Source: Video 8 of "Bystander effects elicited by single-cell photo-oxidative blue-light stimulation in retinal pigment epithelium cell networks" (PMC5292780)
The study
The authors grow human retinal pigment epithelium cells (ARPE-19) as connected monolayers, stress one cell by aiming a 488 nm laser spot (1 Hz, 20 ms flashes) at its mitochondrial network, and image reactive oxygen species (ROS), calcium, mitochondrial membrane potential and cell survival in that cell and its neighbours.

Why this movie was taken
It is the ROS recording made with the gap-junction blocker 18-beta-glycyrrhetinic acid, added 60 min before imaging (usually 100 µM; the dose for this movie is not stated). Green is CellROX Green, which reports hydroxyl radicals and superoxide and binds DNA once oxidised. Magenta is most likely a mitochondrial dye (TMRM or a far-red mitochondrial label; not stated which). Single panel, spinning disk confocal, 60x lens. ROS recordings are described as 600 s long, but no clock or scale bar is visible in the frames supplied, and the stimulated cell is not marked in them.

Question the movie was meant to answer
With gap junctions blocked, does the ROS signal change after one cell is stimulated, and if so when, where within cells, and in which cells?

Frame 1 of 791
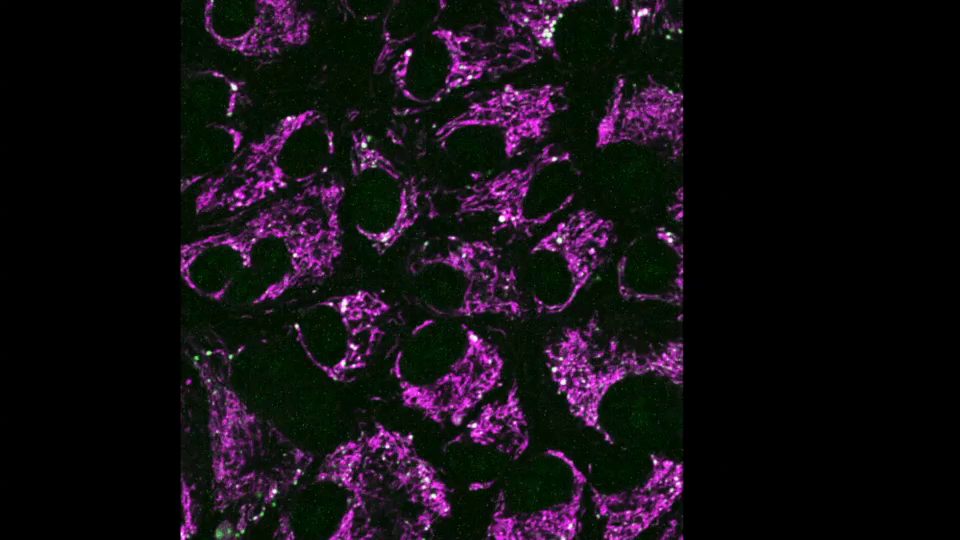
These ARPE-19 cells form a monolayer in which each cell makes much of its ATP in a mitochondrial network, where electrons leaking from the respiratory chain yield superoxide that antioxidant enzymes normally clear. In other work, RPE neighbours are coupled by connexin channels, mainly connexin 43, which pass ions and small metabolites and so could either share a stress signal or dilute it. Here 18-beta-glycyrrhetinic acid should have closed most of those channels. The experiment will stress one cell's mitochondria with 488 nm light, probably absorbed by flavins and other photosensitisers, and ask whether oxidation arises there, in its neighbours, or in both.

At the start the layer looks unstressed: the mitochondria form threads and dense meshes crowded to one side of most nuclei, with thin strands curving around them, and I see no widespread fragmentation or swelling. One cell appears to hold two nuclei. Nuclei carry only faint CellROX signal, so little oxidised probe has yet bound their DNA. Brighter CellROX puncta already lie among the mitochondria of many cells; these could be local oxidation, or probably lysosomes holding dye or autofluorescent lipofuscin. No cell yet stands out as the target, though a centrally placed one has a sparser network than its neighbours.

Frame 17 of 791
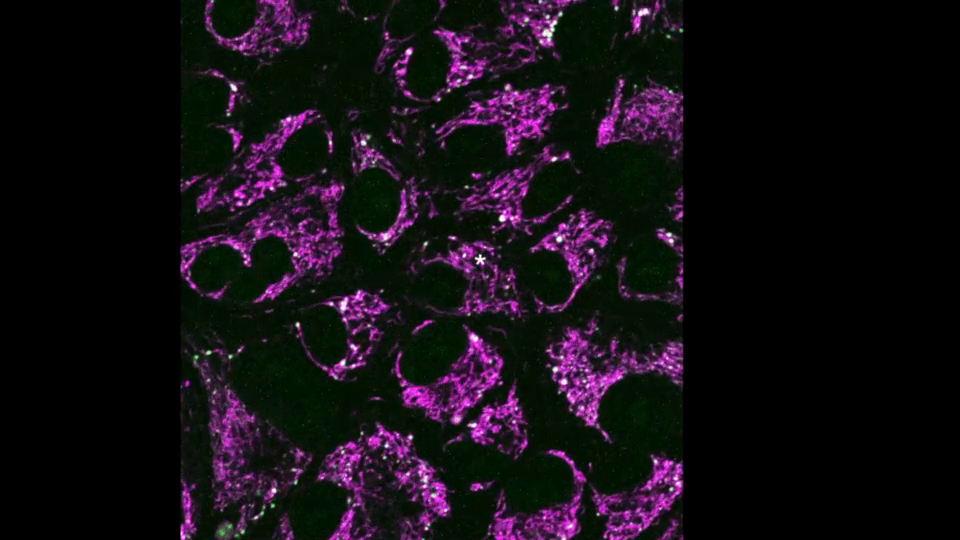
The cell in the middle of the layer, the one with the sparse mitochondrial network, is now probably identified as the target. An asterisk drawn over its mitochondria beside the nucleus most likely marks where the 488 nm spot is aimed, though it does not show whether the flashes have begun.

Neither this cell nor its neighbours shows a response yet. Around the mark its mitochondria keep their threads and their dye, with no fragmentation, swelling or local fading, and its nucleus stays as faint in CellROX as those nearby. The CellROX puncta in the other cells also persist without a clear increase, so they predate any visible response.

If stimulation is already under way, superoxide dismutase, catalase and the glutathione system may be keeping pace, or too little probe has been oxidised and bound to DNA to show. If it is not, this is simply the baseline.

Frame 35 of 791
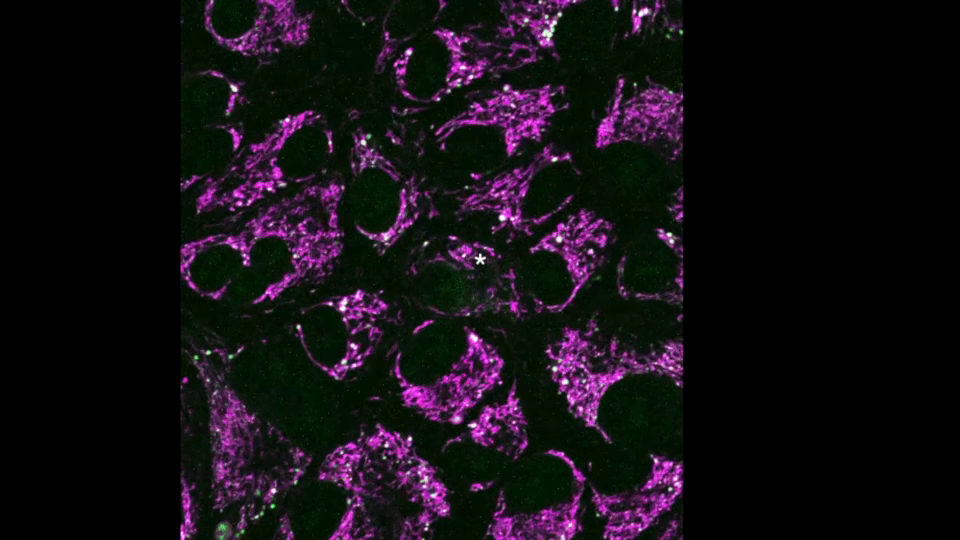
The target cell's mitochondria are now failing, and oxidation is becoming visible inside it, which confirms the marked cell as the stimulated one. Mitochondria between the mark and the far cell edge lose their dye first, as CellROX appears faintly in threads and puncta there. The loss then widens, and a weak, grainy CellROX signal rises in the nucleus. A cluster beside the mark, some mitochondria at the cell edge and strands around the nucleus keep their dye.

Light-driven superoxide has probably outrun local antioxidants and depolarised much of the network, perhaps by opening permeability transition pores. If the dye is not potential-sensitive, bleaching could explain part of the loss. The later nuclear signal may be oxidised probe released from depolarised mitochondria and binding DNA, rather than ROS reaching the nucleus.

Adjacent cells keep their networks and dim nuclei, so the response is confined to one cell so far. That fits blocked junctions but does not prove the blocker is responsible.

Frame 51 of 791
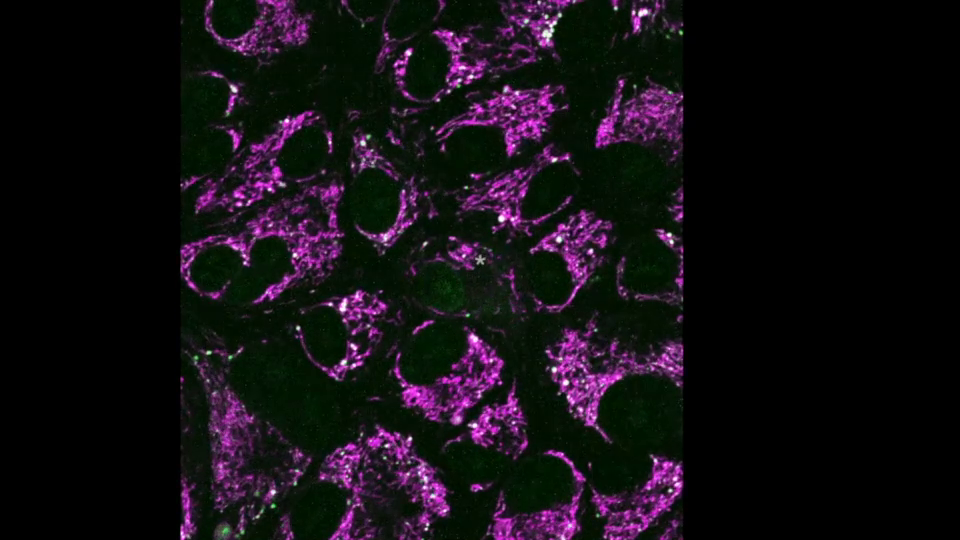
The stimulated cell's oxidation signal is shifting from its mitochondria to its nucleus. CellROX rises gradually there, into a grainy signal with brighter patches, perhaps nucleoli. Meanwhile, the CellROX-marked threads between the nucleus and far cell edge persist at first, then give way to a weak haze. This order strengthens the idea that depolarised mitochondria release oxidised, positively charged probe, which then binds nuclear DNA. New oxidation probably adds to it, but nuclear brightness cannot be read as ROS made in the nucleus.

Depolarisation also continues: mitochondria at the far edge and along the lower side of the nucleus thin and dim, while the cluster beside the mark keeps its dye. Bleaching alone should hit hardest near the spot, so this pattern weakens that explanation if the mark is accurate. It suggests separate mitochondrial units failing independently.

Neighbouring cells, even those directly alongside, keep their networks and dim nuclei. Any ROS crossing to them remains below what CellROX can reveal.

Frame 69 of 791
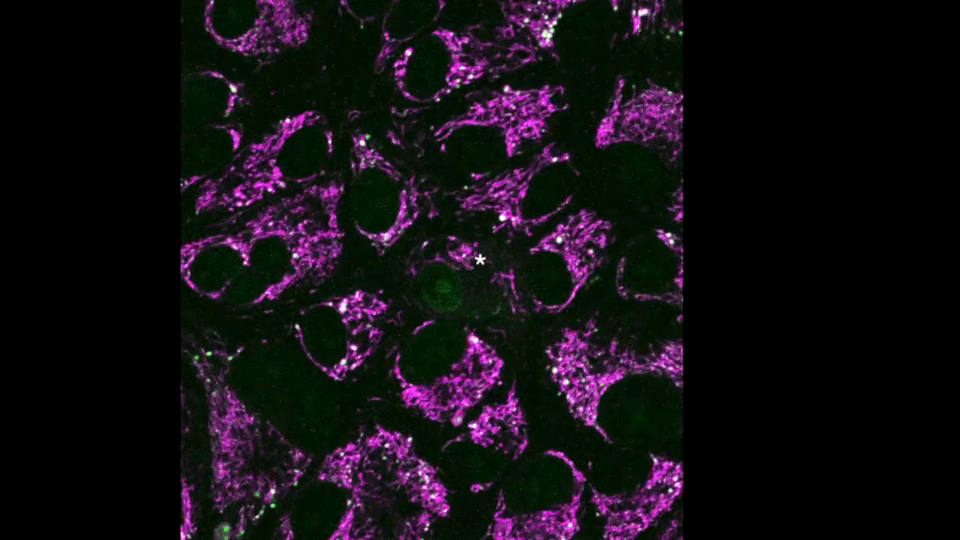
The stimulated cell keeps accumulating oxidised CellROX in its nucleus, while more of its mitochondria drop out. The nuclear signal is now stronger and has resolved into a bright central body on a grainy background, which supports the earlier guess of a nucleolus; the probe may be binding RNA there as well as DNA. The faint CellROX puncta near the mark and below the nucleus disappear as this signal rises, in line with probe moving from mitochondria to nucleus, though they are too few to account for all of it.

The mitochondrial strand under the nucleus vanishes abruptly, together with a neighbouring punctum. That could be sudden depolarisation, or movement out of the thin focal slice. Survivors remain: the cluster beside the mark opens into a looser, ring-like group, and a branched strand at the far edge keeps its dye, so failure is still patchy.

Adjacent cells show no nuclear rise or mitochondrial loss, so visible oxidation stays confined to the target.

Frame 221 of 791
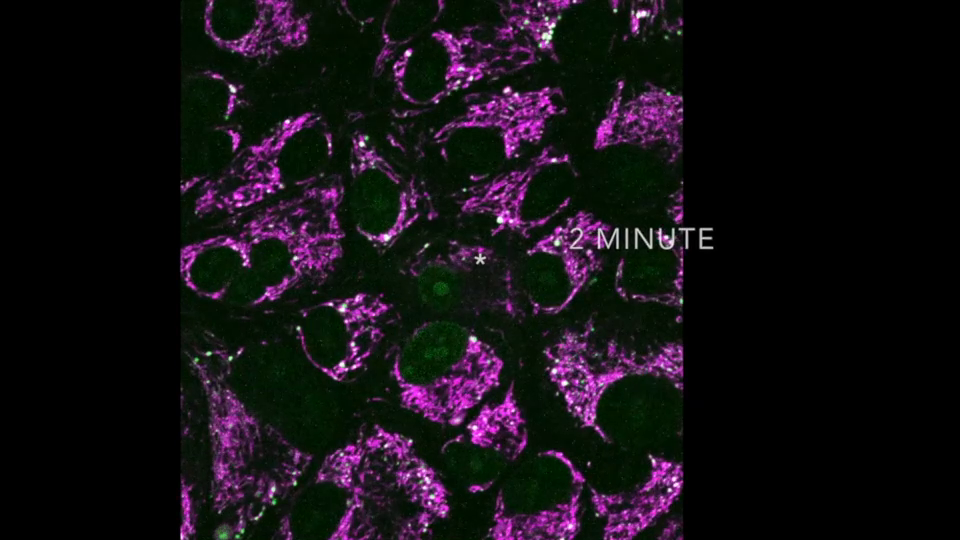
Oxidation is no longer confined to the stimulated cell, and in the neighbour directly below it also begins at mitochondria. Shortly before the one-minute caption, the strand curving along the target-facing edge of that cell's nucleus loses its dye. Within a few seconds CellROX flares along the same nuclear edge, then spreads inward to nucleolus-like bodies. The strand refills after roughly forty seconds, and is dimming again by the end, while the rest of the network stays filled.

A local, reversible depolarisation has thus probably spilled oxidised probe beside the nucleus; a strand merely leaving focus would not release CellROX there. Nuclear CellROX keeps rising after the refill, so fresh oxidation probably adds to it. The strand lies close to the target, which fits hydrogen peroxide or ATP crossing the gap, incompletely blocked junctions, or stray laser light.

The target's far-edge mitochondria briefly regain some dye before fading to weak fragments and haze. Its nuclear CellROX levels off around the one-minute caption and has barely begun to fall. Nuclei of a few other nearby cells brighten only slightly.

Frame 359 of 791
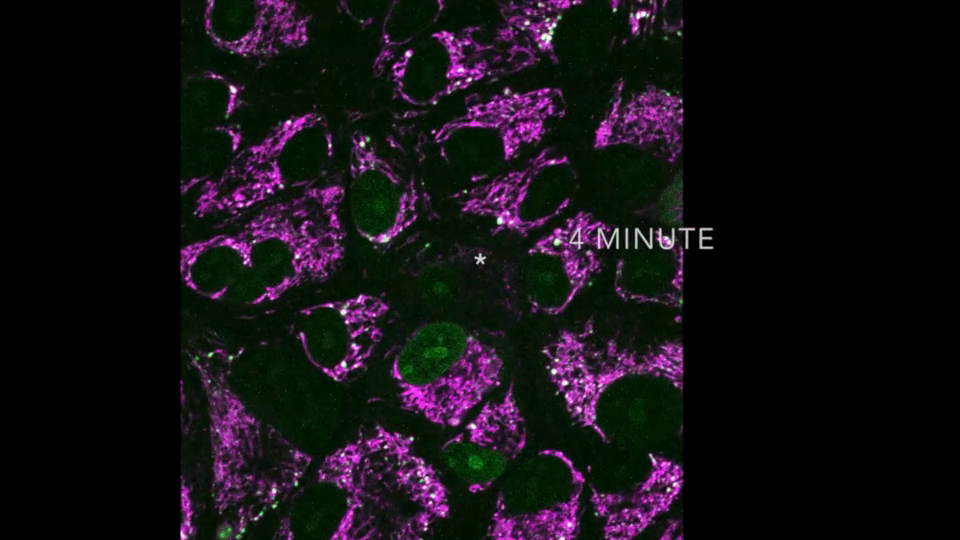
A second unstimulated cell, the small one beyond the already bright neighbour, briefly depolarises its mitochondria and then largely restores them. Shortly after the four-minute caption appears, its network dissolves into cytoplasmic haze, and CellROX rises first along the nuclear edge facing those mitochondria, then throughout the nucleus and nucleolus-like body. The network is re-forming within about twenty-five seconds and regains most of its earlier dye, but the nuclear signal stays. Such reversal argues strongly for a potential-sensitive dye, and adjacent sharp networks argue against defocus.

Transient permeability-transition opening, perhaps driven by calcium or ROS, would explain this. Positively charged oxidised CellROX probably escapes with the dye and is trapped by nucleic acid, so the jump partly reports depolarisation, not only new ROS. The edge-first spread repeats, over a whole network, what the single strand did in the first neighbour.

That neighbour's nucleus brightens further, and its target-facing strand empties again just before the four-minute caption, this time with little recovery. A cell at the field edge gains a similar haze. The target nearly loses its network as nuclear CellROX fades. This scattered response could reflect extracellular signalling or imaging stress.

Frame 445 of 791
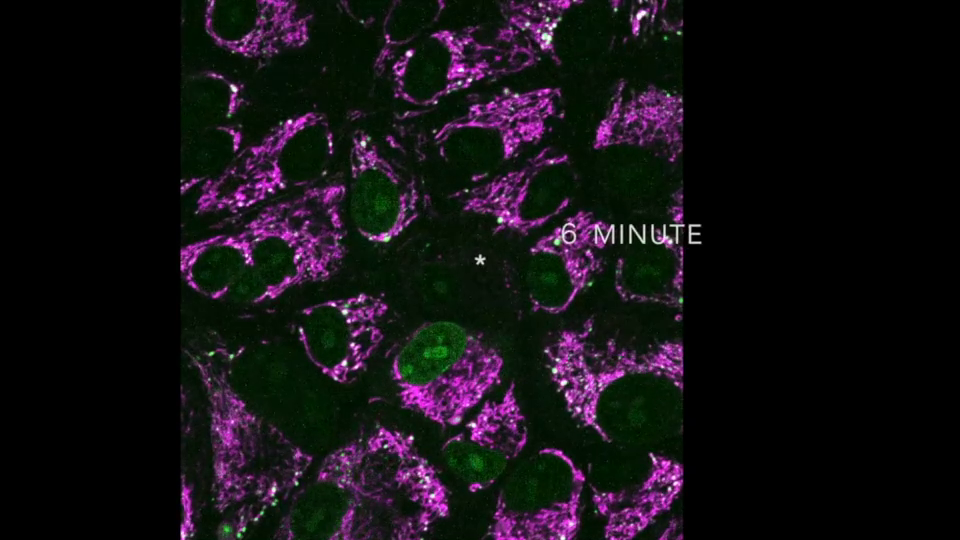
The layer shows no sweeping wave of oxidation; individual cells are instead taking different courses. The stimulated cell has lost nearly all dye-retaining mitochondria, with only scattered specks left, and its nuclear CellROX fades further. With little potential left to drive electron leak, and oxidised probe perhaps bleaching or washing out, this dimming cannot be read as recovery.

The neighbour directly below keeps gaining nuclear CellROX at a steady pace, with its main network still full, so oxidation there continues without a fresh collapse. The small cell beyond keeps its re-formed mitochondria while its nuclear signal weakens slightly, so its depolarisation was survivable over this interval. At the field edge, the haze clears by the five-minute caption and the dye-filled mitochondria seen before it return, probably a second reversible episode, though most of that cell is out of view.

By six minutes a cell near the lower edge gains nuclear CellROX as part of its adjacent network dims, perhaps a partial depolarisation beginning. Such staggered, non-contiguous responses argue against simple diffusion from the target; differing thresholds to extracellular signals or imaging light fit better.

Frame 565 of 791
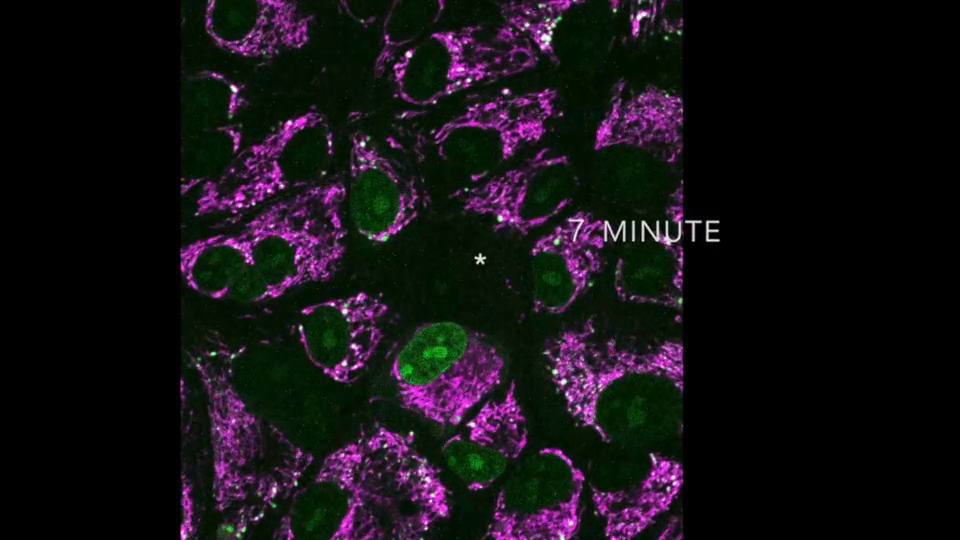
The stimulated cell has now reached an apparent end state for these dyes, while its neighbours mostly hold their mitochondrial potential. Its last mitochondrial specks almost disappear, leaving a few near the right-hand neighbour that could belong to either cell, and its nucleus fades nearly to background without visibly recharging. Collapsed respiration, probe loss and bleaching could all contribute; neither dye shows whether the cell is dead.

The cell near the lower edge turns out to have depolarised only briefly. The dimmed part of its network refills within about ten to fifteen seconds, and its nuclear CellROX peaks and then falls most of the way back by seven minutes. Nucleic acid therefore does not hold all the probe that reaches it; some probably returns to the recharged mitochondria or leaves the cell. A second, shallower dip follows during the seven-minute caption and also reverses.

The neighbour directly below goes on gaining nuclear CellROX. Part of its network beside the nucleus becomes paler and hazier while the rest stays filled, so some mitochondria may be losing potential; a small focus shift could mimic this. The small cell beyond keeps its restored network, and most other nuclei creep upward, with no new wave from the target.

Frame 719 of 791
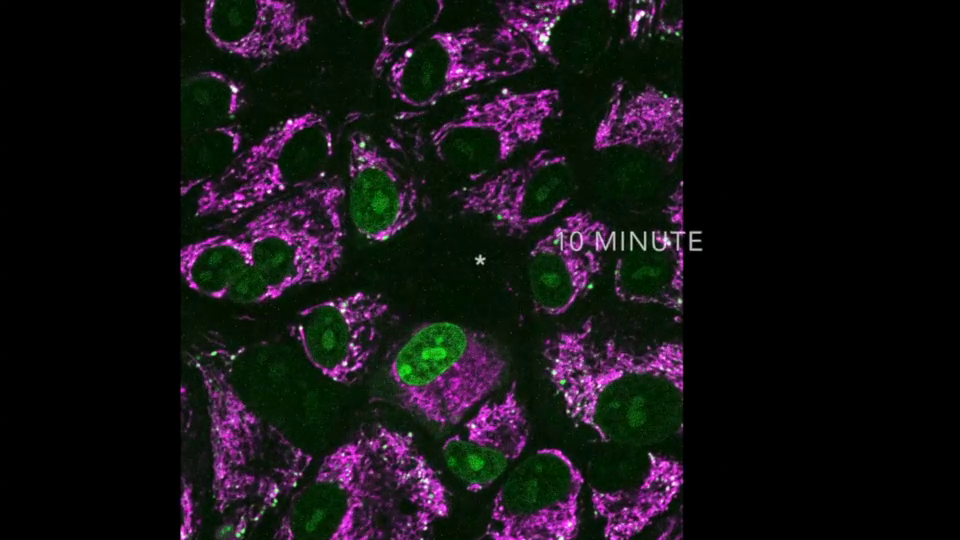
Brief mitochondrial failures keep recurring in unstimulated cells, while the neighbour directly below the target slides into a slow one. During the eight-minute caption the cell near the lower edge loses dye from the network around its nucleus, its most complete episode yet. Its nuclear CellROX jumps, the network refills within about half a minute, and the nuclear signal then falls back. Soon after nine minutes the upper-left neighbour loses a mitochondrial limb on the side of its nucleus away from the target. CellROX appears as a faint haze there, its nucleus brightens, and the limb re-forms by about ten minutes.

In the neighbour below, much of the network has blurred into haze by nine minutes and does not re-form, while nuclear CellROX climbs further. The small cell beside it stays sharp, which argues against defocus. This gradual decline perhaps reflects defences or ATP reserves wearing down.

Other nuclei, some not touching the target, also rise, which fits background oxidation under imaging light. In endothelium, 18-beta-glycyrrhetinic acid itself depolarises mitochondria (PMC9328419), so the blocker may be priming these cells, although their networks were filled at the start. The target remains dark in both dyes. Blocked junctions, if they are fully closed, have not prevented oxidation in neighbours.

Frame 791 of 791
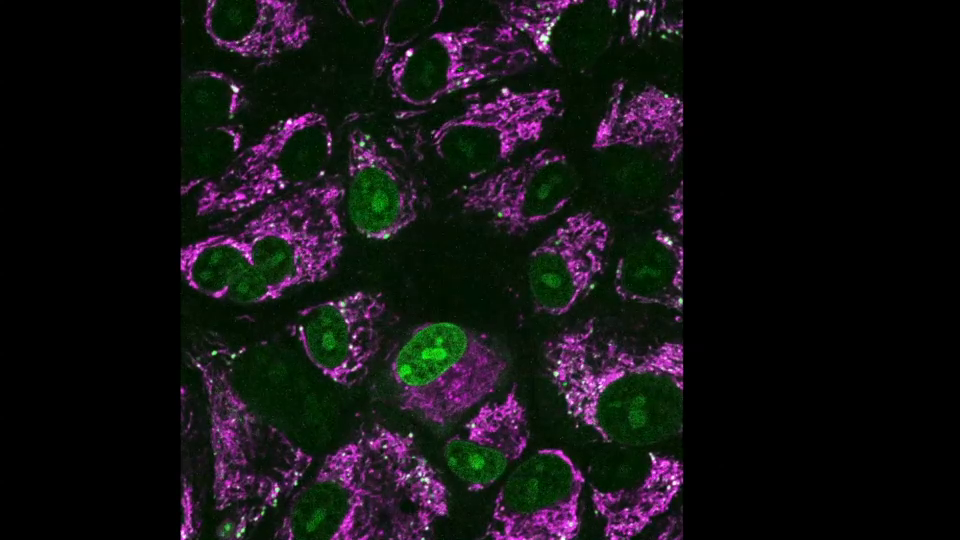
The neighbour directly below the target keeps losing mitochondrial potential and shows no recovery before the recording ends. Its already hazy network pales further while its nuclear CellROX levels off at the highest signal in the layer, so probe supply and loss may now be near balance. Nearby mitochondria, including those of the small cell beside it, remain filled, so the decline is deepest in this cell. The left-hand neighbour's network also pales on its target side as its nucleus brightens, and part of the network near the lower edge looks looser; partial depolarisation is likely, but a slight focus change or bleaching could contribute.

The target stays empty of both signals. The upper-left neighbour stays bright, and the nuclei of the left and right neighbours are still rising.

Over the whole recording, then, oxidation began in the target's mitochondria and nucleus, then appeared unevenly elsewhere, with several brief, reversible mitochondrial failures and one sustained decline. With junctions presumably blocked, extracellular signals, imaging light or the drug itself remain plausible drivers. Separating them needs unstimulated, drug-treated cells and an unblocked control; cell death needs its own marker.

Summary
ARPE-19 mitochondria leak superoxide that antioxidants normally clear. Stressing one cell's mitochondria should test whether blocked connexin channels keep oxidation local. In the first minute (frames 35–69), the target's mitochondria lost their dye piecemeal while CellROX appeared first in threads, then in the nucleus. Nuclear signal levelled off around one minute, faded after two, and by seven (frame 565) the cell was nearly empty of both signals.

The neighbour directly below responded just before the one-minute caption. A mitochondrial strand on its target-facing side lost dye, CellROX flared along the adjacent nuclear edge and spread inward, and the strand refilled after roughly forty seconds. Its nucleus then brightened steadily; its network became hazy from about seven minutes and paled to the end. Other cells had brief, reversible losses: the small cell (just after four minutes), a field-edge cell, a lower-edge cell (repeatedly, from six minutes) and part of the upper-left neighbour (after nine). By the end most nuclei, including distant ones, had brightened somewhat; the strongest lay mainly near the target.

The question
Partly answered. CellROX does change with the blocker present: in the target's mitochondria and nucleus within the first minute (frames 35–69), then in the nucleus of the neighbour below from just before the one-minute caption (clear at frame 221). The small cell jumps after four minutes (frame 359), the upper-left neighbour is clearly bright by frame 719, and other nuclei have risen by frame 791, mostly modestly. Blocking junctions therefore did not abolish neighbour oxidation, if the drug worked. This movie cannot say whether the drug altered the response. A companion recording with a similar two-signal view, whose drug condition I could not confirm, also shows neighbours brightening and a target nucleus that fades. Nuclear brightness mixes new ROS with probe released from mitochondria.

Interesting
First, nuclear CellROX began at the edge facing the failing mitochondria in the neighbour below and the small cell, so part of it is probably released probe. In the lower-edge cell the nuclear rise largely reversed after refilling. I am confident of the reversals, not their cause; transient permeability-transition opening is plausible. Cyclosporin A, calcium imaging and a mitochondria-targeted ROS sensor would test it.

Second, the target lost nuclear CellROX although most neighbours retained theirs. The 488 nm flashes may bleach this probe, which they also excite, or membrane damage may let it escape. The loss is clear, the cause unknown. Stopping the flashes after the rise, with a membrane-impermeant DNA dye present, would separate these.

Third, the cell I called binucleate appears to hold a third, smaller nucleus, revealed as CellROX rises in all three together. It could reflect failed cytokinesis, or be a deep lobe or an overlapping cell; I am moderately sure. A DNA, lamin and membrane stain in three dimensions would decide, and comparing such cells would show whether ploidy affects oxidation.

